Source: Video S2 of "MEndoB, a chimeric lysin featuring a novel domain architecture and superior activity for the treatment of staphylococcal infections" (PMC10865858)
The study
The authors build chimeric peptidoglycan hydrolases, enzymes that cut the bacterial cell wall, choose one (MEndoB), and test it on staphylococci in serum, in human blood and in infected animals.

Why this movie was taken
It is part of the zebrafish infection test. A wild-type (AB/TU) larva, 48 h post-fertilization, kept in phenylthiourea to prevent pigmentation, anaesthetised and embedded in agarose, received about 2.5 × 10^4 CFU of Staphylococcus aureus Cowan I carrying pCN56_GFPmut2 through the duct of Cuvier. MEndoB (4 ng) was injected 2 h later. A companion movie shows a PBS-treated larva. Green is GFP from the bacteria. Left panel: phase contrast with GFP overlaid; right panel: GFP alone. Epifluorescence, 4× objective, 30°C, one image every 15 min; the printed clock runs from 4.50 to 17.25 h (probably hours post-infection, not stated). Scale bar not stated for the movie; probably 500 µm, as in the related figure (printed there as "mm").

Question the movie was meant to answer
How does the bacterial GFP signal in the larva behave over time after MEndoB injection, and where is it?

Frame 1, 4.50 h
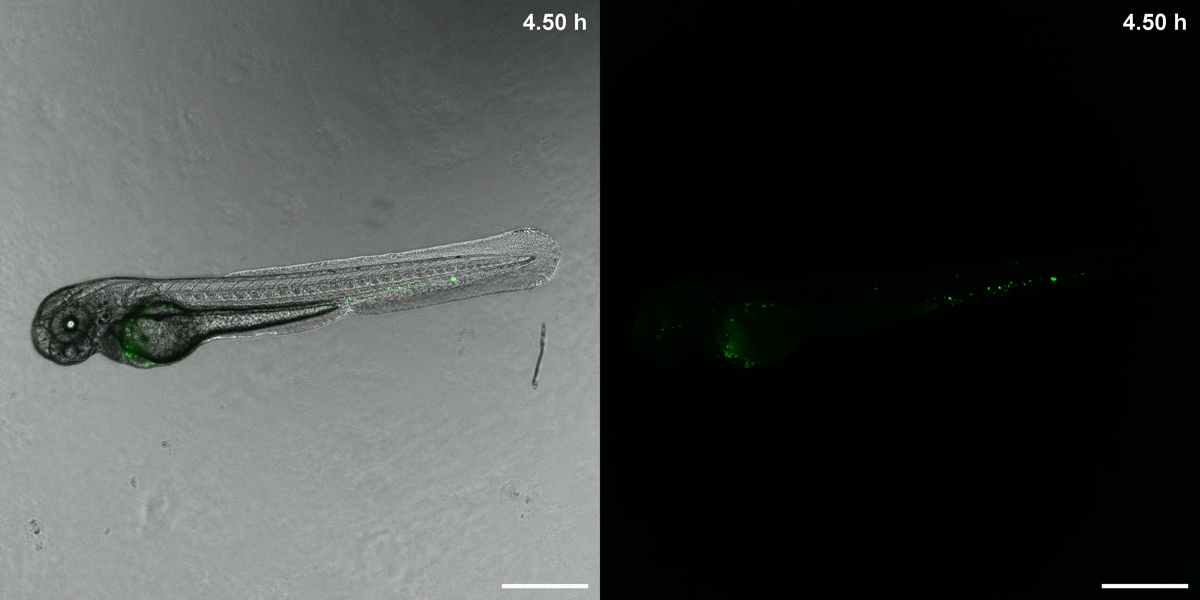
The larva is a small, transparent host with a beating heart, closed circulation and working macrophages and neutrophils, but no adaptive immunity yet. Its duct of Cuvier carries venous blood across the yolk to the heart, so *S. aureus* injected there travels throughout the body. In other zebrafish studies, phagocytes take up most blood-borne staphylococci within hours, and some survive inside them and later seed growing foci. MEndoB should cut peptidoglycan until turgor bursts the cell and GFP leaks out, so killing should erase bright spots. Bacteria sheltered inside phagocytes may be harder to reach.

If the clock counts from infection, the enzyme has already acted for about 2.5 h, so this is not a pre-treatment baseline. GFP-bearing bacteria persist at two main sites: the anterior yolk surface beside the heart, along the duct's course, and the ventral tail behind the yolk extension, where the caudal vein and blood-forming tissue lie. A few spots occur around the eye and in the trunk. Each spot is probably a cluster or a loaded phagocyte, since single cocci would be hard to resolve at 4×; the diffuse yolk glow may be partly autofluorescence. The body is straight, with clear somites and intact fins, so the infection has not visibly damaged the host.

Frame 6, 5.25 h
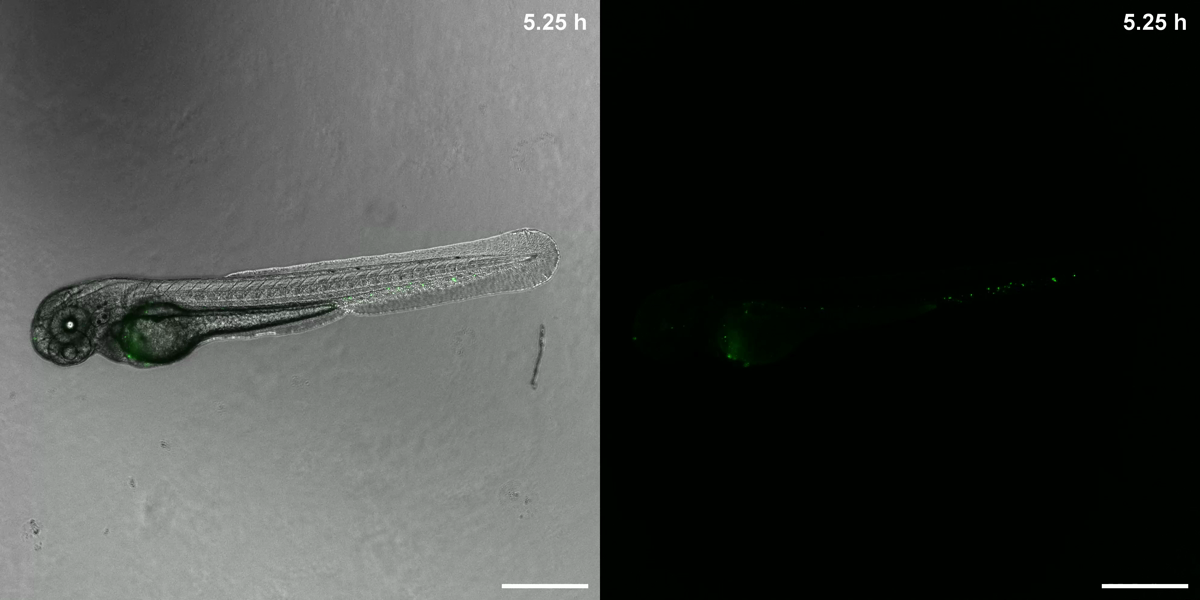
The larva is losing GFP-bearing staphylococci faster than they are being replaced, at both main sites. Over 45 min the focal signal roughly halves on the anterior yolk, leaving only a few bright clusters low near the heart, and it also roughly halves in the caudal vein region, where foci stay in their row but shrink and dim. The spots around the eye have mostly faded, though one is now distinct at the front of the head.

Equal loss at separate sites fits an enzyme distributed by the blood, with MEndoB lysing cocci and their GFP dispersing. Phagocyte killing could look the same, and acidic phagosomes can dim GFP before the bacteria die. In the companion PBS-treated larva, however, total GFP rises by about 9% over the same 45 min, so host defence alone did not clear that animal; it began several times brighter, and one pair of larvae cannot set the enzyme's share. The diffuse yolk glow outlasts many of the spots, which favours partial autofluorescence, though released GFP could contribute. The host's body shape remains normal.

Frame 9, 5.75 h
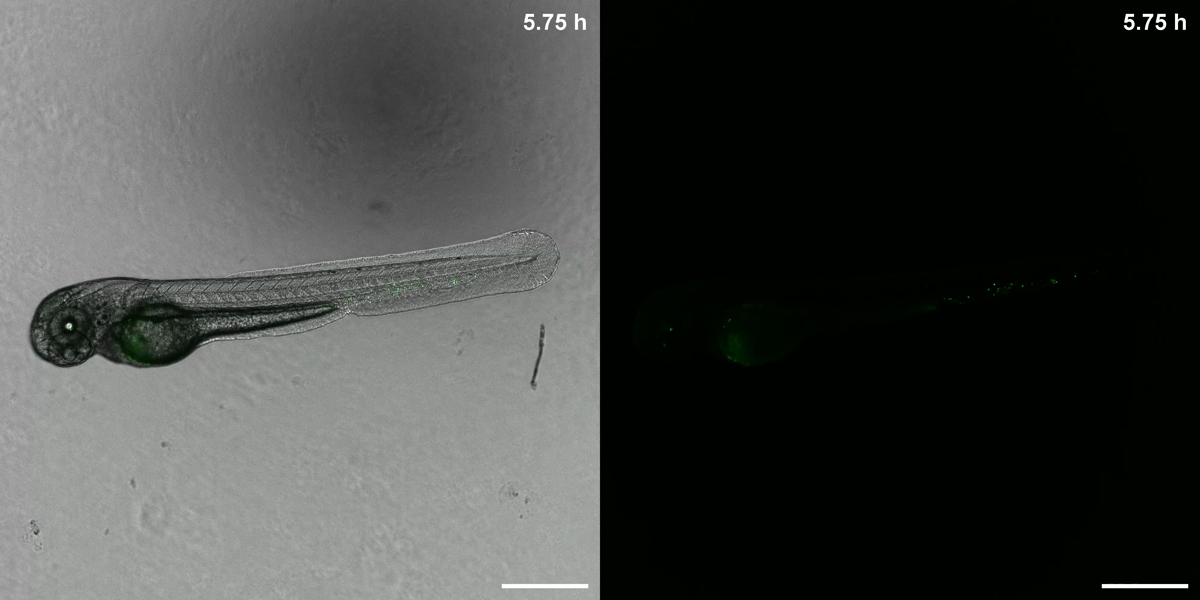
Staphylococcal signal keeps falling fastest over the yolk, where focal GFP drops by about 60% in 30 min, against about a quarter in the tail. The last bright clusters near the heart dim through 5.50 h and are almost gone at 5.75 h, leaving mostly the diffuse glow. This fits continued lysis of cocci where enzyme-carrying blood crosses the yolk, although phagocyte killing remains possible.

In the caudal vein and blood-forming region, the most posterior large cluster weakens and starts to split into separate points, and several smaller spots now lie slightly out of line in the anterior half of the tail. Infected macrophages or neutrophils moving through this tissue could produce that pattern, as could clusters breaking up; growth cannot be inferred from it. The front-of-head spot lies roughly 75 µm more dorsally at 5.50 h and is gone by 5.75 h, as a travelling phagocyte might be. Beside the lens, a spot that was faint brightens about threefold, too fast for growth; gathering bacteria or a focus change is more likely. The somite boundaries look sharper, so a focal shift may account for part of both the losses and the appearances. The host's body remains intact.

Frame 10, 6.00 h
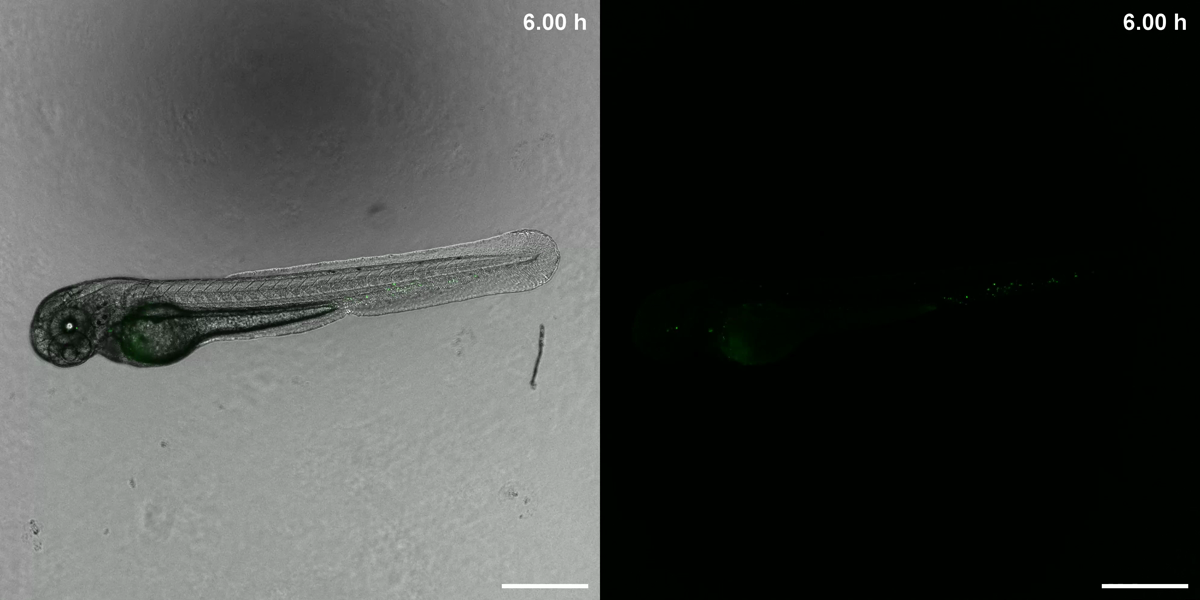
The infection is now redistributing as well as shrinking. The anterior yolk surface stays nearly clear of bright clusters, but GFP-bearing staphylococci appear just in front of it, between the eye and yolk near the heart, where none stood out 15 min earlier. Growth of a new focus this bright from undetectable cocci in 15 min is unlikely. A loaded phagocyte crawling off the yolk, or a cluster lodging from venous blood, is more plausible, though a focus change could also reveal one.

The spot beside the lens persists but lies slightly farther back. If it is the same object and the bar is 500 µm, it moved roughly 30 µm, within the range of a crawling macrophage, but its host cell is unlabelled.

The caudal vein and blood-forming region keeps its row of foci, but their summed signal falls by a further 14% or so in these 15 min, so clearance there continues at about its recent pace. The posterior cluster now resolves into several separate points. The larva's body shape remains normal.

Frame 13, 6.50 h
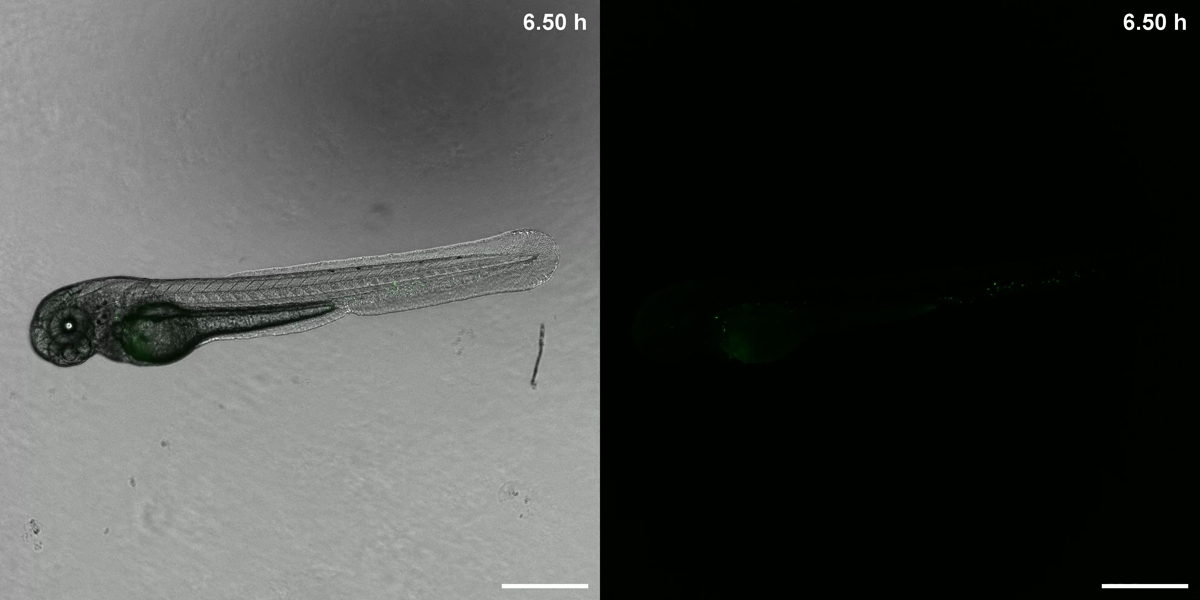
The larva's bacterial foci are still turning over, but those in the head prove short-lived. GFP-bearing staphylococci beside the lens brighten and appear as two adjacent spots at 6.25 h, then all but vanish by 6.50 h. A loaded phagocyte leaving the focal plane, a cluster washed away by blood, or rapid lysis could each explain this. The brief brightening is too fast to read as growth.

In front of the yolk, the focus noted earlier lies more dorsally at 6.25 h and holds that place at 6.50 h, with fainter spots along the yolk edge. If it is one object and the bar is 500 µm, it shifted roughly 80 µm and then stopped, which fits a crawling phagocyte better than free cocci in flowing blood.

The caudal vein region keeps its row of bacteria but loses about a third of its focal signal in this half hour, so less than a quarter of the 4.50 h level remains there. Clearance in the tail is therefore also substantial, by enzyme, phagocytes or both, though a slight focus change could contribute. The larva's body remains intact.

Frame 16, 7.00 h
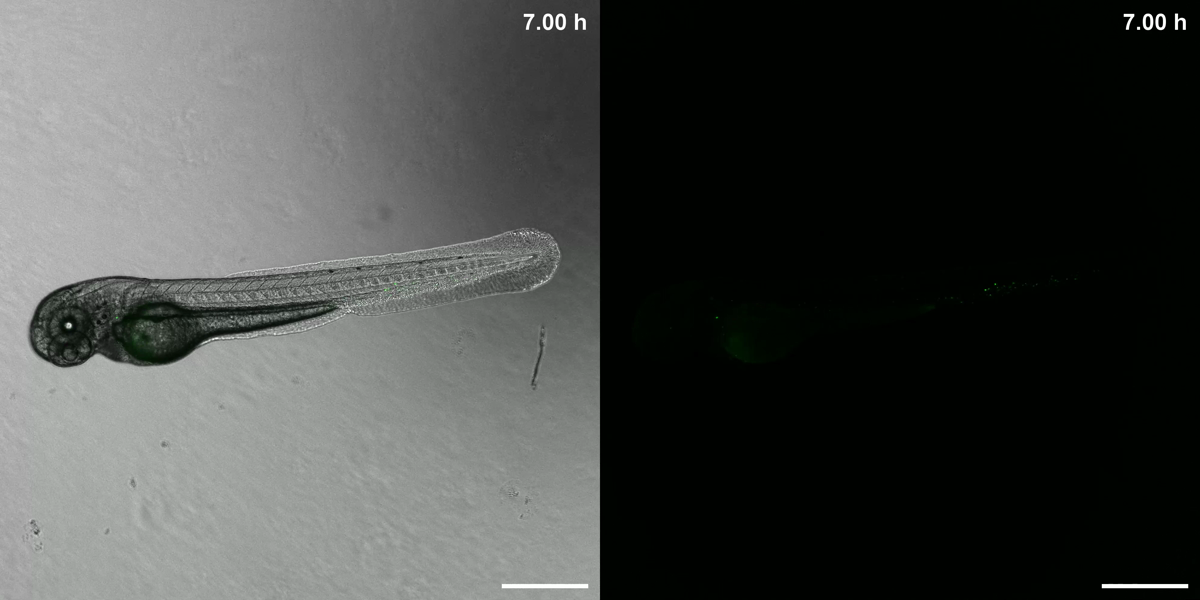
Staphylococcal clearance has slowed to the slow loss of a small remaining population, with the tail's summed focal signal nearly level over this half hour. Along the front of the yolk, the faint GFP-bearing spots are lost by 7.00 h, after a brief reappearance low on the yolk edge at 6.75 h. The focus just in front of the yolk stays where it settled, so its carrier, if it is a phagocyte, has probably stopped crawling. Free cocci would more likely be swept on by blood, although a cluster stuck to the vessel wall would also stay put.

In the caudal vein and blood-forming region, bacteria persist mainly in the anterior half of the tail, while the most posterior foci are weak by 7.00 h. One focus in the anterior half about doubles in brightness at 7.00 h and becomes a close pair of points. A doubling within 15 min is too fast for growth, so bacteria or loaded phagocytes gathering there, or coming into focus, are more likely. Lysis by MEndoB, killing inside phagocytes or movement of infected cells could each explain the losses. Fin and somite detail also shifts, so focus may account for some changes. The larva's body remains intact.

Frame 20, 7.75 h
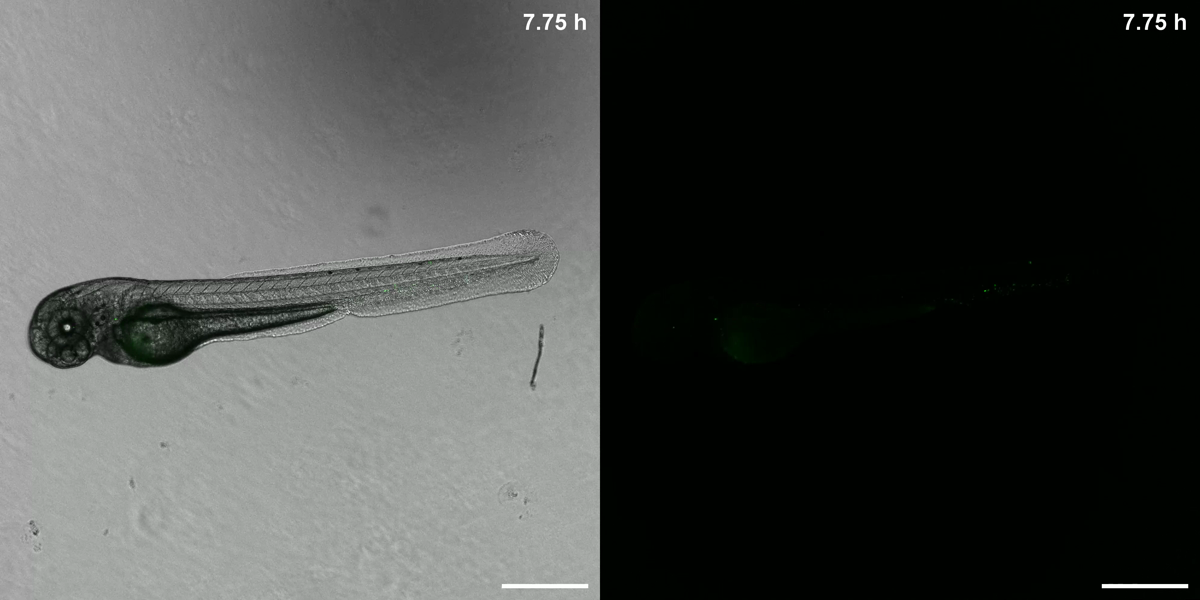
The remaining staphylococci hold on in the caudal vein and blood-forming tissue, where several GFP-bearing foci survive in the anterior half of the tail. Their summed signal falls by only about a fifth over 45 min, and the brightest one keeps both its place and its brightness. Bacteria sheltered in phagocytes, or an enzyme pool that is falling, could explain this plateau; the movie cannot separate them.

A focus emerges in the dorsal tail, above the notochord near the dorsal midline, faintly at 7.50 h and clearly at 7.75 h. It could be a cluster lodged in an intersegmental or dorsal vessel, or a loaded phagocyte that has left the ventral tissue. Near the lens a focus is again distinct at 7.25 h and at 7.75 h. Fin and somite detail changes at the same time, so a new focal plane may simply have revealed bacteria already there; neither spot is evidence of growth or spread. The lens-side spot also suggests that the loss there at 6.50 h need not have been killing.

Spots also return briefly along the front yolk edge at 7.25 h. The focus in front of the yolk stays put, consistent with a settled carrier or an adherent cluster. The larva remains intact.

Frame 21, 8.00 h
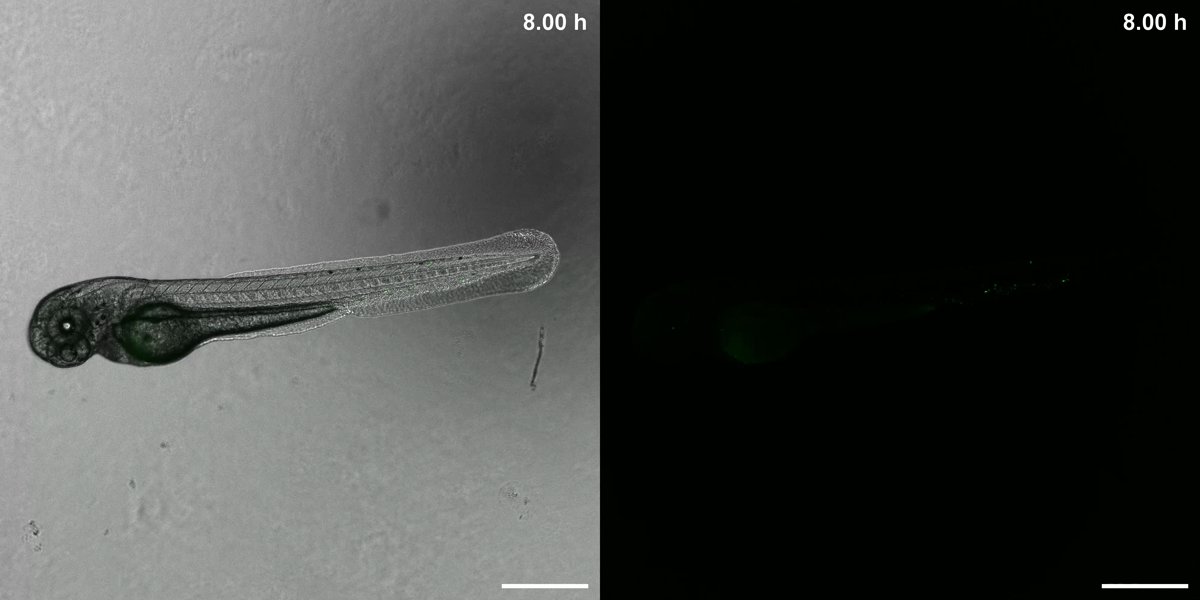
The larva loses its last distinct focus in front of the yolk, while staphylococci persist in the caudal vein and blood-forming tissue. The anterior focus had held its place since 6.25 h and is no longer distinct at 8.00 h. Lysis by MEndoB, killing inside a phagocyte or departure of the carrier cell could each explain this, as could defocus. The spot by the lens, by contrast, keeps its place and brightness, so the change is not a general dimming of the head.

In the tail, GFP-bearing foci keep roughly the same positions but look more compact, and the most posterior one stands out more strongly. Notochord and fin detail changes at the same time, so this is probably refocusing rather than bacterial growth.

The dorsal focus stays in place through that change, which argues against a cluster passing in blood and favours one lodged in a vessel or held by a stationary phagocyte. The tail therefore remains the main reservoir, and the larva's body is still intact.

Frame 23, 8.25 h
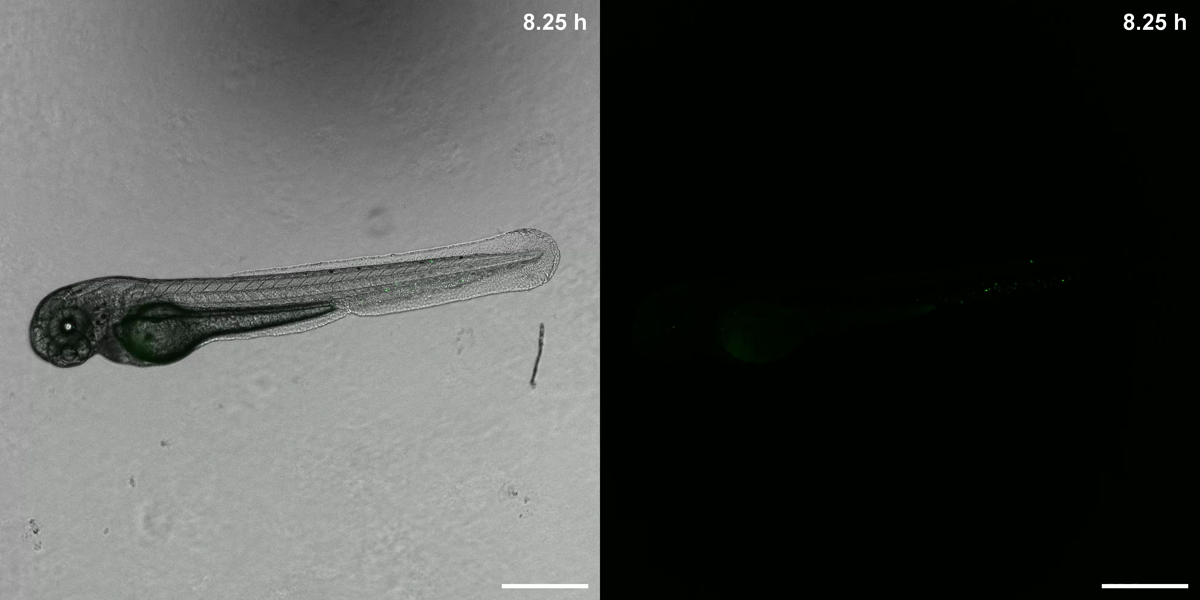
The staphylococci left in the tail are now held in place, with little sign of either clearance or growth over these 15 min. The dorsal focus and the brightest foci at either end of the caudal vein row keep their positions to within about 10 µm, if the bar is 500 µm. Flowing blood would carry free cocci much farther, so these bacteria are probably stuck to vessel walls or inside phagocytes that are not crawling.

A few more faint GFP-bearing spots show between and in front of the bright ones, reaching toward the end of the yolk extension. Notochord detail is lost at the same time, so a focal shift probably revealed them, and they do not show spread.

The focus in front of the yolk does not return despite this shift, which modestly favours real loss or departure over defocus. The lens-side spot remains faint, and the larva is still intact.

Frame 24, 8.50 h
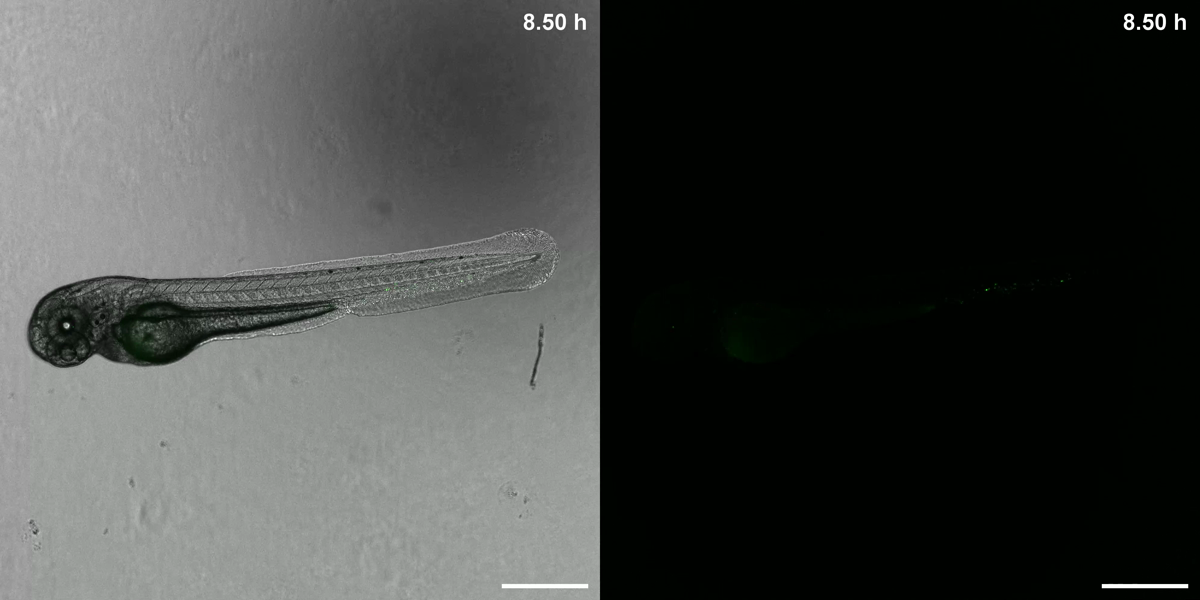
The staphylococci in the dorsal tail are no longer detectable, while those in the caudal vein and blood-forming tissue stay put. The dorsal focus had kept its place from 7.75 to 8.25 h, so its loss within one 15 min interval suggests an abrupt event: lysis with GFP dispersing, a cluster detaching into the blood, or a loaded phagocyte moving off. Fin and somite detail changes again, so defocus is possible, but the same focus stayed visible through two earlier shifts, which makes this somewhat less likely.

In the ventral tail, the bright GFP-bearing foci at both ends of the row hold their positions, the posterior one slightly weaker, and small foci remain between them. This supports bacteria that are anchored or inside stationary phagocytes, where MEndoB may reach them poorly. None enlarges, so there is no sign of outgrowth. The diffuse yolk glow and the larva's body shape are unchanged.

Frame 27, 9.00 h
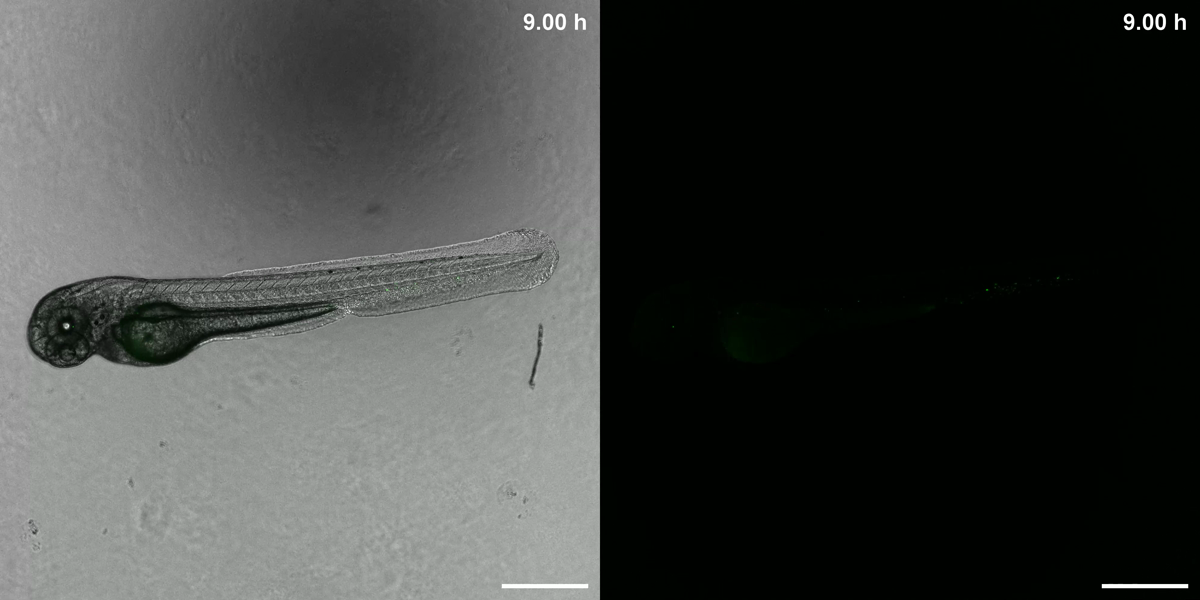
The remaining staphylococci keep their hold in the caudal vein and blood-forming tissue, but their summed GFP falls by roughly a quarter between 8.75 and 9.00 h. The bright focus in the anterior half of the tail looks sharper at 8.75 h, without more total signal, and then loses about a third of it in the same place by 9.00 h. Somite and fin detail changes too, so focus explains the brief sharpening and may explain part of the dimming; lysis by MEndoB or killing inside a phagocyte could contribute to the rest. The brightening is not evidence of growth.

The posterior focus remains distinct, within about 30 µm of its earlier place if the bar is 500 µm. That fits an anchored cluster or a nearly stationary phagocyte.

The dorsal focus does not return in either later image despite the changing focus, which modestly favours real loss or departure. The lens-side spot becomes brighter in the same place and is now the only distinct focus in the head, so it too is held rather than carried by blood. The diffuse yolk glow persists, and the larva's body remains intact.

